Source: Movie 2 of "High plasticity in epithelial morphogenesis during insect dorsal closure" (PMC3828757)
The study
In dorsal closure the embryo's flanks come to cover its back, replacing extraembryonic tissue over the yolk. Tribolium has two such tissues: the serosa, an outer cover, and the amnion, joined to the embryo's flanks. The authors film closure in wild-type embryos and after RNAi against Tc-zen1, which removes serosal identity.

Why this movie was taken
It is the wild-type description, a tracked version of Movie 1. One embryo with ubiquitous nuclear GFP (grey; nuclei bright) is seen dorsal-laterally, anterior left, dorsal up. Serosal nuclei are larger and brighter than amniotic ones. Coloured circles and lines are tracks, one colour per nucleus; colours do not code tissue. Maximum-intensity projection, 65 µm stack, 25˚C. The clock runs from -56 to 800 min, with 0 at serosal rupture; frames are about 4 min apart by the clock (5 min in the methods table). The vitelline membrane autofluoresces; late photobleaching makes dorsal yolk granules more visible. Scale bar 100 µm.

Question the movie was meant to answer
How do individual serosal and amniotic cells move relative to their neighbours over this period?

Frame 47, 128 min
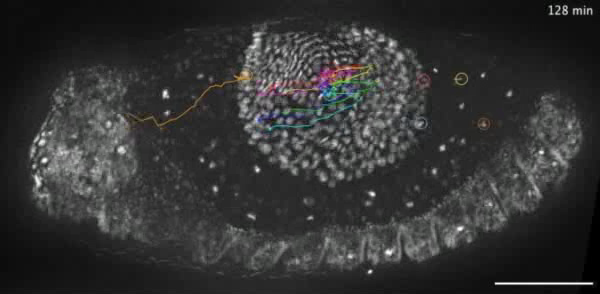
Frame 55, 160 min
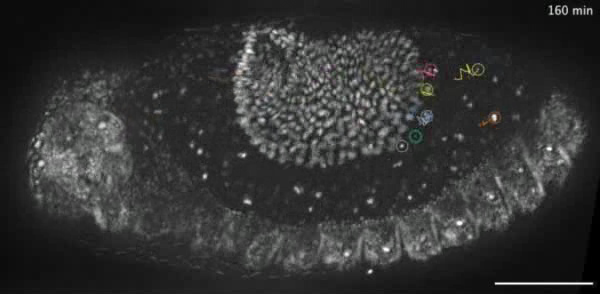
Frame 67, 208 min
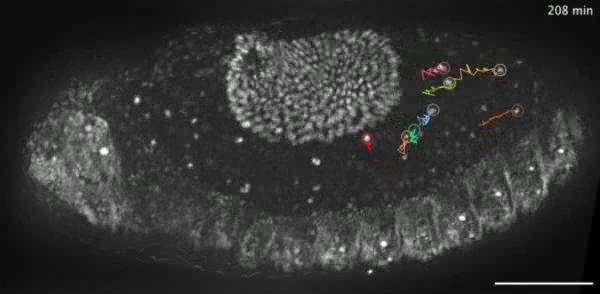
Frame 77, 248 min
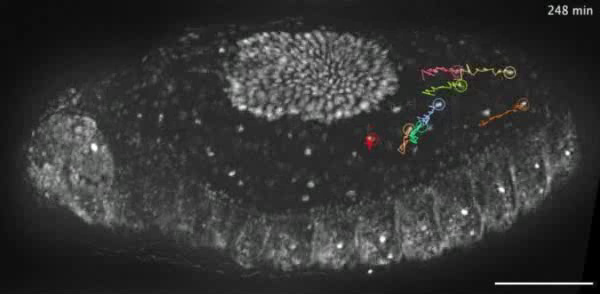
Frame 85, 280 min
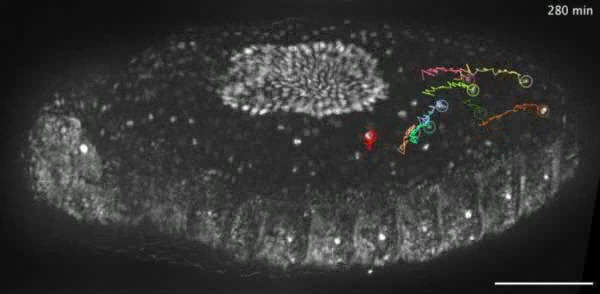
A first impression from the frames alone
A reversible whole-egg twitch every 12–16 min starts with the posterior snap and dies out about 4 h later. In the frames, the flank jogs rearward 2–5 µm and recoils from about 116 to 340 min, and the dorsal serosa dips about 10 µm with many of these jogs. The tracked posterior nuclei also draw sawtooth paths. The beats speed up slightly, weaken, and stop by about 360 min. Earlier withdrawal surges came about 20 min apart (8, 32, 52, 72 min). Contraction waves in these membranes are known from other work (PMC12538966). Unexplained here are the start with the second rear-margin snap, the participation of the embryo's flank, and the ending while a sizeable disc remains. My inference is one membrane oscillator that loses its grip as the serosa shrinks; embryonic muscle or yolk contraction is equally open, and 4-min frames undersample each beat.

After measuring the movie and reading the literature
Known body-wide pulses during beetle dorsal closure
As the beetle embryo closes its back, its flank, head and membranes jerk back and forth about every 11–15 minutes, a real movement that the source paper already describes as rhythmic waves and whose driving force these movies cannot identify.

What is untested comes first: no movie here shows what drives the pulses, which tissue moves first, or in which direction the wave travels.

The movement itself is real. From about 100 to 360 min after serosal rupture the flank, head, amnion and shrinking serosal disc jerk and recoil. Flank windows move up to 5-6 px sideways and 8-12 px vertically in one frame (about 1 µm per px), while debris on the shell moves under 0.6 px and the same flank windows are almost still later. Two other intended references did move, probably because tissue entered them. The averaged beat shows the head going forward and down while the rear half goes rearward. The upper disc edge dips on 7 of 14 beats.

A rhythm passes a shuffle test in 3 of 5 independent recordings. In this embryo it holds in 4 of 8 overlapping windows, from about 180 min, shortening from 14.8 to 10.7 min before it fades. Earlier windows, including those over the withdrawal surges and the rear-margin snap, fail. The peak list shows no gap there, but that alone establishes neither a start nor continuity. A second wild-type embryo gives 12.0-13.7 min in 4 of 7 windows, with no acceleration. Of three Tc-zen1 RNAi recordings, which lack a serosa, one has a 13.4-min rhythm in 1 of 4 windows, one shows irregular pulses, and one is too coarse.

The serosa therefore does not seem required, a point resting on one RNAi recording and the paper's own text. Beat size stays level while disc area halves, then falls; this argues against a proportional loss of grip, not against a threshold. Amnion, embryo and yolk all remain open.

The source paper already reports the phenomenon. Its text names rhythmic posterior-to-anterior waves, says they move epidermal and amniotic cells, gives their start and end relative to serosal contraction and degeneration, and describes them after RNAi. Fig. 4B,D plots the zigzag tracks, and Fig. 2F2 shows this movie's tracks. The three points called unexplained are thus described, though not mechanistically. Figs 3, 5, 6 and 7 were not opened. The nearest other paper treats membrane waves around rupture.

What is left is a period and its shortening in one embryo, with a clock that disagrees with the methods table (4 versus 5 min). That is a small addition to a known phenomenon.

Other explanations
1. Drift, focus or playback artefact (about 2%). Against: shell debris and scale bar still. For: two other supposed references moved (probably contaminated).

2. Sampling alias of a faster rhythm (about 10%). Against: WT at 4 and 5 min give 10.7-14.8 and 12.0-13.7 min, but in one embryo each. Not excluded: no embryo was sampled at two rates. Movie 9, the only 1-2 min film, is RNAi at 22˚C; its first 70 min gave weak spectral peaks of 6.9 and 4.2 min in the leg window, with a similar 4.5-4.7 min peak in shell noise. The clock (4 min) and Table S2 (5 min) disagree, so Movie 1 periods could be 25% longer.

Cause, all untested (rough shares):
3. Serosa as sole driver (about 7%): against, RNAi Movie 6 and the paper's text; the serosa may strengthen the waves, which the paper calls more pronounced in WT.
4. Amnion (about 40%): present in both genotypes; membrane contraction waves before and after rupture are reported.
5. Embryo, body wall or muscle (about 35%): flank and head take part; a review allows an embryonic origin.
6. Yolk (about 18%): not separable in projections.

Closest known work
Nearest: PMC3828757 (source, passages opened): same phenomenon, tissues, start, end and presence after RNAi. Left as new: only a period estimate (10.7-14.8 min in this embryo) and its shortening in one embryo.

PMC12538966 (opened in parts): membrane contraction waves in Tribolium, five before and one after rupture in one embryo, 4-5 post-rupture waves 'in quick succession' in another, at roughly constant or similar frequency into retraction, with changed angle. It covers the time around rupture and the membranes, not the later dorsal-closure series.

PMC9574626 (passages opened): review; pulsatile and peristaltic behaviour of insect amnion in germband extension and dorsal closure, perhaps of embryonic origin.

PMC4786423 and PMC4586499, opened by search terms: nothing on these pulses in the passages returned.

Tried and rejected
Drift and splice artefacts: rejected for Movie 1. In Movies 3 and 6 the still membrane windows touch the image border, so vertical drift was tested one way only; the lower membrane window of Movie 3 moved (SD 0.8 px in x) and a line in Movie 6 slid along its own length (SD 0.8-1.8 px).

Acceleration as a general rule: not supported (1 of 2 WT). In Movie 3, peak picking gave a median of 17.5 min with intervals of 10-30 min, against 12-14 min by spectrum, and its last three windows fail (p 0.23-0.53). Movie 6 fails in its first three windows (p 0.28-0.35). Movie 5 gave 16 min, its sampling limit, p 0.47. Movie 9 gave spectral peaks from 9.4 to 15.8 min holding only 17-28% of power, with no shuffle test.

My earlier rejection of a start at the posterior snap is withdrawn: neither start nor continuity is established. Serosal shrinkage as cause is not supported but a threshold effect is not excluded. Disc area gave no beat signal. Pre-rupture waves: step values in frames 2-12 read only, none obvious, no detection test.

